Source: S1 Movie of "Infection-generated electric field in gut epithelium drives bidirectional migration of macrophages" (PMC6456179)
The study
The authors measure bioelectric signals in mouse gut (cecum) epithelium with and without Salmonella infection, and test in culture how primary mouse macrophages behave in an applied electric field, with and without bacteria.

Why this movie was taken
It is the basic test of macrophages without bacteria. Primary peritoneal macrophages from C57BL/6 mice, adhering to tissue culture plastic, are exposed in a shallow chamber to a direct-current field of 4 V/cm, a strength chosen from the authors' gut measurements and trials in culture. Single panel, phase contrast, no fluorescent marker. The label '+ ---> -' gives the field orientation: anode (+) on the left, cathode (-) on the right. One frame every 5 min, 71 frames, clock from 00:00:00 to 05:50:00 (h:min:s), at 37°C and 5% CO2. Scale bar 50 µm, printed in the first frame.

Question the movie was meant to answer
Do macrophages move or change shape in an applied electric field, and does their movement have any relation to the field's orientation?

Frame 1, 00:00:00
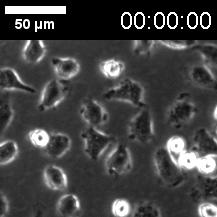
These are primary mouse peritoneal macrophages, phagocytes that adhere through integrins and crawl by actin-driven protrusion at the front and myosin-driven retraction at the rear. Without a guiding cue, macrophages typically ruffle in several directions and wander slowly. A steady field could bias that cycle: in other cells, fields are thought to redistribute charged membrane proteins and alter ion transport, polarising signals such as PI3K. Direction depends on cell type, so the test is whether these cells select the anode, the cathode or neither, and whether their shape follows. With no bacteria present, any bias would have to arise without bacterial cues.

At time zero the population is adherent but has no obvious common polarity. Most cells are flattened and phase-dark, roughly 20–30 µm long, and their long axes point many ways. Small dark patches at several edges of one cell, as in the close-up, are probably ruffles or thin protrusions competing before one front wins. One cell near the anode side already has a long taper toward the cathode, but a single still cannot tell tail from leading process. Several rounded, phase-bright cells are weakly spread or perhaps dying; some touch spread neighbours, which could be simple contact or early engulfment.

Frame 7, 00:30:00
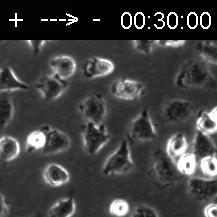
Some macrophages are beginning to polarise, and the clearest cases put their front toward the anode, but the population has not yet moved together. The best example was a rounded, phase-bright cell: within 5 min it pushed out a thin process toward the anode, and by 30 min it has a broad ruffled front there, a smooth rounded rear facing the cathode, and a body roughly 10 µm further anodeward. So that cell was weakly spread, not dying. Near the cathode-side edge, a spread cell now ruffles on its anode side, and another cell has entered from that edge.

Other cells are still testing directions: one extended a process toward the cathode and withdrew it within about 5 min, another lost its anode-pointing taper and rounded up, and two neighbours became triangular with little displacement. Probably actin assembly is being biased toward the anode while competing protrusions persist. Random wandering could still explain so few cases. The macrophage touching a rounded cell now ruffles around it, but engulfment is not shown.

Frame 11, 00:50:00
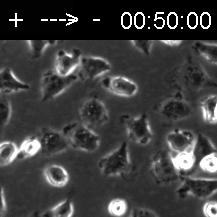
More macrophages are now settling on an anode-side front, and some have begun to pull their bodies after it. A central cell shows the sequence best: protrusions at several corners gave way to one ruffled front facing the anode and a smooth, rounded cathode-facing rear, and the body shifted roughly 8 µm anodeward. Its jagged neighbour toward the cathode lags: it ruffles on its anode side but keeps another ruffle at its flank, and its body has moved only a few micrometres. The first cell to polarise has flattened and advanced until its front touched a neighbour. Two other cells, including one entering from the cathode side, also ruffle anodeward. Probably actin protrusion is stabilising on that side while myosin contraction draws in the rear, though nothing here reports either.

The response is uneven. One spread macrophage ruffled anodeward, but its protrusion then swung to a flank with little net movement; another spread and ruffled across the field axis, and some rounded cells stayed put. The bright cell beside a macrophage elongated and reached anodeward, so it is probably a live, motile cell, making early engulfment unlikely.

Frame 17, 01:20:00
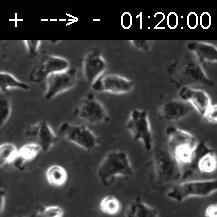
Anode-side polarity is now producing body movement in more macrophages, though at uneven speed and with fronts ahead of rears. A rounded cell lying against a spread neighbour ruffled on its anode side from about 01:05, then flattened behind a broad, thin front that by 01:20 had run roughly 13 µm anodeward, while its rear came only about 4 µm. A bright cell that entered from the cathode edge followed the same order: it elongated, formed a ruffled front and trailed a narrow rear. Probably actin protrusion and new adhesion come first, and rear contraction and release follow. At the anode edge, a cell's body narrows and recedes while its cathode-pointing tip stays put, so that taper is a retraction tail that is slow to detach.

Polarity does not guarantee progress. The jagged cell stretched across the field axis, still ruffling anodeward but gaining little ground, and a neighbour's wide anode-side protrusion around 01:10 collapsed. One weakly spread cell rounded up further and stayed in place, which argues against fluid flow carrying the population. Not every rounded cell is fixed, however: one very bright round cell low in the field crept roughly 4 µm anodeward without obvious spreading.

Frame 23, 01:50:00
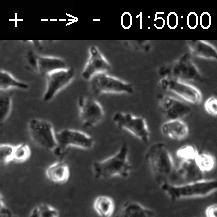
Polarity is now turning into whole-cell advance in some macrophages, through separate front and rear steps. Near the cathode side, one cell pushed a long process anodeward past its neighbour by 01:30; its rear then shortened and parted from a bright rounded cell, leaving a compact body with a smooth cathode-facing back, roughly 10 µm further on. The jagged cell, stalled across the field axis, built a pointed anode-side front and swung obliquely behind it. Probably a persistent actin front reorients the cell, while adhesion release and contraction at the rear set how far the body follows.

Other cells lack that coordination. At upper centre, one has a broad anode-side front but a cathode-pointing tail still anchored. A macrophage against a bright cell separated from it and rounded, its ruffles changing sides; this argues against engulfment there and shows polarity can be lost. Several rounded cells hardly moved, so the response still appears to depend on spreading and traction.

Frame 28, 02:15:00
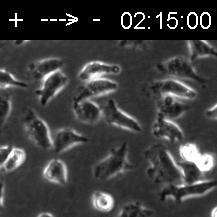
Tail release and renewed spreading are now letting more macrophages complete the anodeward crawling cycle. At upper centre, the cell with the anchored tail finally freed it: its cathode-facing end drew in by about 02:05, while its front extended obliquely toward the anode. The jagged cell consolidated into one broad anode-side front and a tapered rear, advancing several micrometres. Probably actin protrusion and new adhesion hold the front, while myosin contraction and adhesion release let the rear catch up.

Near the cathode side, a rounded macrophage first ruffled at one anode-side corner around 02:00, then flattened into a broad anode-facing front with a smooth, curved rear, so rounding is reversible. Its elongated neighbour extended a process anodeward and then widened it, but its rear moved little. Another rounded cell in the lower anode-side half spread into a triangle without clear travel. The upper triangular cell rounded, then lengthened along the field with a cathode-pointing extension, so alignment and migration are not yet uniform.

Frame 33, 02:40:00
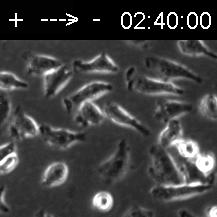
Anodeward crawling now includes long, field-aligned cells that extend and draw in their rears while keeping a persistent front. Near the cathode side, the upper elongated macrophage spread a thin fan anodeward by 02:35. By 02:40 the fan's edge has thickened into dark arcs, probably ruffles, and the rear has followed by roughly 10 µm. The elongated cells above and well below it also advance. At the anode side, a macrophage arched and rounded at 02:30–02:35, then re-spread with an anode-facing front; its neighbour extended into the space it left, though its rear barely moved. The upper central cell retracted its cathode-pointing extension and rounded, then pushed out an anodeward process by 02:35. Probably the field repeatedly biases where actin protrusion restarts.

That bias can still fail. The cathode-side cell that had flattened anodeward lost its front, rounded and then lengthened across the field against bright cells. Another cell's tail lengthened cathodeward, while a lower central cell stayed transverse and rounded cells remained nearly stationary.

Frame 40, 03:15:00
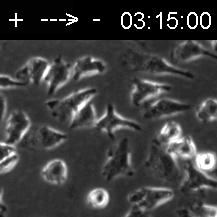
Most spread macrophages now bias their advance toward the anode, but front and rear move at different times. The long cell near the lower cathode-side edge shows this best: its rear drew in roughly 14 µm between 02:50 and 03:00, then its front pushed forward as the rear kept following, leaving a shorter cell with its whole body anodeward. The uppermost elongated cell has the opposite imbalance, with a thin fan running far ahead of a tail that barely moved. Below it, the cell that had spread a fan earlier lost that lead and shortened. Probably actin protrusion is repeatedly biased, while adhesion release sets when each body follows.

Contact may be interrupting this cycle. The central oblique cell, touching a neighbour on its anode side, branched into a star by 03:00; its cathode-facing tail shortened, but it found no single front. The leading cell of the upper anode-side cluster rounded by 03:00, then protruded anodeward again.

Near the cathode side, one bright round cell began spreading a ruffled anode-side edge by 03:15, so it is alive, while its neighbour rounded up. The isolated rounded cells remain nearly stationary.

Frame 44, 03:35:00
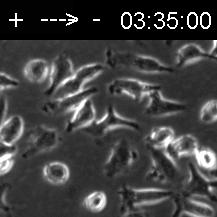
Delayed rears are now catching up, so persistent anode-side fronts become net travel. In the uppermost elongated macrophage, the stuck tail drew in mostly within the first 5 min, then the front advanced by 03:30, shifting the whole cell roughly 15 µm. The macrophage below it compacted, then re-extended along the field with its tail following. Probably adhesion release relieves tension that had limited the next round of actin protrusion, though neither is labelled.

Contact can redirect or fragment that front. The third cell of this group began ruffling on its flank at 03:25, touched its neighbour's tail by 03:30 and hardly advanced. The star-shaped cell, previously without a clear front, has built a broad anode-side protrusion, but its cathode-facing tail stays anchored. In the upper anode-side cluster, the leading cell rounded again as a follower stretched obliquely anodeward.

The lower central cell remains transverse and now ruffles on its cathode side, while isolated rounded cells barely move: the bias is strong but not absolute.

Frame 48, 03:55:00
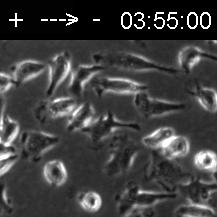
Spreading is turning a rounded macrophage into an anodeward crawler, which fits the idea that many rounded cells lack traction rather than sensitivity to the field. In the upper anode-side group, this cell ruffled on its anode side by 03:40, spread a front over the next 10 min, then tapered its cathode-facing rear as its body shifted anodeward. Probably the field biases where actin protrusion starts, and new adhesions then let myosin pull. Full spreading may not be essential: a very bright round cell low in the field put out a small anode-side ruffle and crept roughly 4 µm that way while still round.

Below the first cell, the leading elongated cell drew in its tail by 03:50 and opened a broad, thin fan anodeward. Of the three field-aligned cells near the cathode side, the middle one advanced front and rear together. The lowest, once parted from its neighbour's tail, rebuilt a broad anode-side front, which fits contact having interrupted it. Its rear and those of the uppermost and star-shaped cells remain anchored, stretching the bodies.

A bright cell separated from its very bright neighbour and shifted anodeward, again without engulfment. The lower central cell stays transverse.

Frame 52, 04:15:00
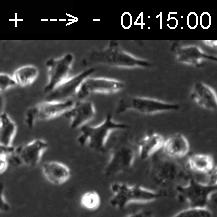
Anchored rears are now releasing in several macrophages, and stored stretch becomes whole-cell travel toward the anode. In the uppermost elongated cell, the long tail held until about 04:05, then shortened sharply by 04:10, while its thin anode-side fan advanced only a little. The sudden timing fits adhesions yielding under myosin tension, though neither is labelled. Its middle neighbour pulled in its rear and compacted first, then re-elongated farther anodeward. The lowest did the reverse, extending its front by 04:05 while its rear barely followed, so the two ends are only loosely coupled.

Contact does not always stop movement: in the upper anode-side group, a compacted cell stretched obliquely past its neighbours by 04:15. The star-shaped cell shortened its tail and made a new anode-side ruffle, yet keeps its flank process. One bright cell ruffled, elongated and largely parted from its round partner.

The anode-side cell that had begun crawling rounded up again, and isolated round cells stayed put, so this polarity remains reversible.

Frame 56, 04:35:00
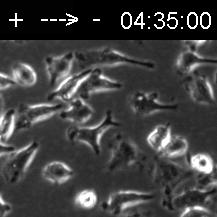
Macrophages are rebuilding anode-side fronts after the recent rear releases, but a field-aligned body does not guarantee that a front persists. The lowest of the three cathode-side elongated cells, now the middle elongated cell of the field, shows this: its thin fan broke into ruffles by 04:20 and had drawn back roughly 8 µm by 04:25, leaving a knobbly head while the tail stayed fixed. It met no neighbour, so contact cannot explain this loss; probably new adhesions failed under tension. Another field-aligned cell, nearer the lower edge, instead released its rear between 04:20 and 04:25, then extended its front.

The leading elongated cell of the upper anode-side group moved both ends anodeward. Below it, a ruffled cell became a long oblique wedge with a tapered rear. The star-shaped cell's anode-side process advanced as its cathode-facing tail shortened, though its flank process thinned without releasing. The uppermost cell advanced until it met a neighbour, its tail stretching again.

The bright cell that had parted from its round partner rounded up and shifted cathodeward against it, so cell contact can probably override the field locally. Engulfment is not shown.

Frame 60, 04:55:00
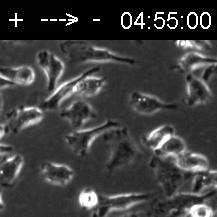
Rear release is again setting the pace of anodeward travel, and this round shows both orders of events. The uppermost elongated cell drew in its tail by 04:45, then opened a broad fan past its neighbour by 04:55. The leading elongated cell of the anode-side group edged its front forward while its tail held, then pulled in roughly a third of its length between 04:45 and 04:50. Probably adhesions yield abruptly to myosin tension.

The star-shaped cell is simplifying its competing processes: its flank process has been drawn into a broad anode-side margin behind which one cathode-facing tail trails, though a corner still ruffles on that flank. The middle elongated cell lost its knobs and became a smooth teardrop, but its tail stayed fixed and no fan returned.

Near the cathode side, a very bright round cell flattened and stretched anodeward by 04:50, so it too was alive. An isolated rounded cell now ruffles at several corners without travelling, suggesting it is motile but unpolarised. The lower central cell remains transverse.

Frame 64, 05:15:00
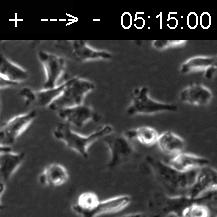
Macrophages keep renewing anode-side protrusion, but body travel still waits for the rear. The uppermost elongated cell held its tail until 05:05, then drew it in sharply by 05:15. The elongated cell near the lower edge drew in its rear steadily from 05:00 while pressed against a very bright round cell; dark processes then appeared beneath the round cell and on its anode side. They may be the elongated cell's front slipping past or the round cell's own ruffles, and phase contrast cannot separate the two. The round cell barely shifted, and both outlines stay distinct.

The middle teardrop regained anode-side protrusion, then split it into two lobes by 05:15 with its tail fixed: probably two actin fronts compete while rear adhesions hold. In the upper anode-side group, the thin oblique cell that had squeezed past its neighbours narrowed its fan to a rounded knob, then pushed a ruffled head anodeward on a thin neck, its body lagging. Its bright neighbour flattened and spread. The star-shaped cell advanced one corner but has a distinct flank point again, so its fronts still compete.

In the touching pair on the cathode side, the bright cell that had lain across the field rounded, yet shifted anodeward and extended a process there; rounding does not always abolish directional movement.

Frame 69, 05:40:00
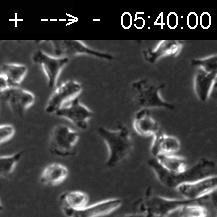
Anode-side cells are now converting spreading into travel as their rears let go. The thin oblique cell pushed its head onward until 05:20, then its rear sprang free and rounded up by 05:25 while a thin, broad front opened anodeward, carrying the body roughly 15–20 µm. Probably the new adhesions at the head held long enough for myosin tension to break those behind. The star-shaped cell lost its flank point by 05:25 and drew in its cathode-facing tail more gradually, ending compact with a broad ruffled margin.

Without rear release, protrusion gained nothing: the two-lobed middle cell spread a ragged fan, but its tail stayed fixed and its front did not advance. A rounded cathode-side macrophage elongated across the field against a neighbour whose front had retreated.

The very bright round cell near the lower edge dimmed, ruffled from 05:20 and shifted roughly 10 µm anodeward in step with its elongated partner, so it is a live cell rather than a passive obstacle; both outlines remain distinct, and engulfment is not shown. The isolated round cell stayed put, again arguing against fluid drift.

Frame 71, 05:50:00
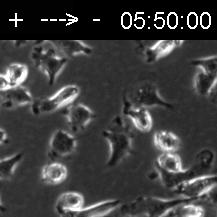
Macrophages end the recording still cycling between anodeward protrusion and rear release. Near the top, a long cathode-facing tail drew in steadily over both intervals, by roughly 15–20 µm. An oblique cell below did the reverse, pushing its front roughly 10 µm anodeward while its rear barely moved. Low on the cathode side, a spread cell lost its flank process and extended a broad anode-side front. The middle cell smoothed its ragged fan into a thin sheet, but its tail stayed fixed.

A bright round macrophage parted from its neighbours and grew an anode-side process, whereas a flattened cell near the anode edge rounded up within 5 min and the oblique cell's neighbour lost its anode-pointing process. The lower central cell remains transverse and the isolated round cell stationary. Together, the movie shows anode-biased crawling without bacteria, probably through biased actin protrusion, but no uniform shape. Proving that the field sets direction needs no-field or reversed-field controls.

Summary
Macrophages crawl by pushing out an actin-driven front, gripping the plastic, then contracting and releasing the rear. At 00:00 they were adherent without common polarity. From about 00:30 some stabilised an anode-side ruffled front with a smooth or tapered cathode-facing rear; by 01:20–01:50 several bodies followed. By 03:15–03:35 most spread cells were biased toward the anode, several stretched roughly along the field. From 03:35 to 05:50 travel came in pulses: fronts extended, tails stayed anchored, then rears drew in, sometimes within 5–10 min. The uppermost elongated cell advanced roughly 15–25 µm between 03:35 and 04:35. Averaged over all cell-covered area, anodeward motion grew from about 1.5 µm/h in the first half hour to about 5 µm/h in the last, so the bias built up over hours. Fronts also split, collapsed or met neighbours, and some cells rounded and respread. At 05:50 the cycle was still running. The field probably biases where protrusions start or survive, while rear adhesion limits progress; no signal, actin, myosin or adhesion was labelled. Engulfment was never shown.

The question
Yes. Many macrophages moved, and spread cells mostly travelled toward the anode; mean motion was anodeward in every part of the recording, with only small, inconsistent motion across the field. Shape changed too: compare the mixed orientations at 00:00 with anode-side fronts and cathode-facing tails at 01:50, 03:35 and 04:35. Elongation along the field was common but temporary, and by 05:50 shapes were more mixed again. A round cell low on the anode side stayed within about 2 µm along the field throughout, which argues against stage drift or flow carrying everything. This movie alone cannot prove that the field causes the direction, because it has no field-free period, reversal or parallel control. Other movies of the study help: with the anode on the opposite side of the frame, untreated macrophages went to that side, and neuraminidase-treated cells showed no net direction. A field-free control is still missing from what I saw.

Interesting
1. Rear release seems to set the pace. Tails held, then shortened abruptly (uppermost cell, 04:05–04:10; thin oblique cell, 05:20–05:25), whereas the middle cell's anchored tail blocked advance. Fairly sure of the pattern, unsure of the mechanism; macrophages lacking RhoA and RhoB have severely impaired tail retraction (PMC4848558). Test: image labelled adhesions and inhibit myosin or ROCK; directional bias might survive as speed falls.

2. Spreading is not sufficient. The lower central cell was spread and ruffling yet gained little ground along the field for almost six hours. It may be a different macrophage state, too adhesive, or insensitive to the field. Moderately sure it is a real non-responder, but it is one cell. Test: track many cells, reverse the field, then stain for subtype markers and integrins.

3. Full spreading may not be necessary either. One very bright round cell moved about 27 µm anodeward by 04:35, mostly in two bouts (00:40–02:00 and 03:20–04:00) with pauses between, with a small anode-side ruffle at 03:55. Bouts and ruffles suggest low-adhesion crawling more than a steady electrical pull on a loose cell. Low to moderate confidence. Test: actin inhibition, fixed cells and inert beads in the same field.

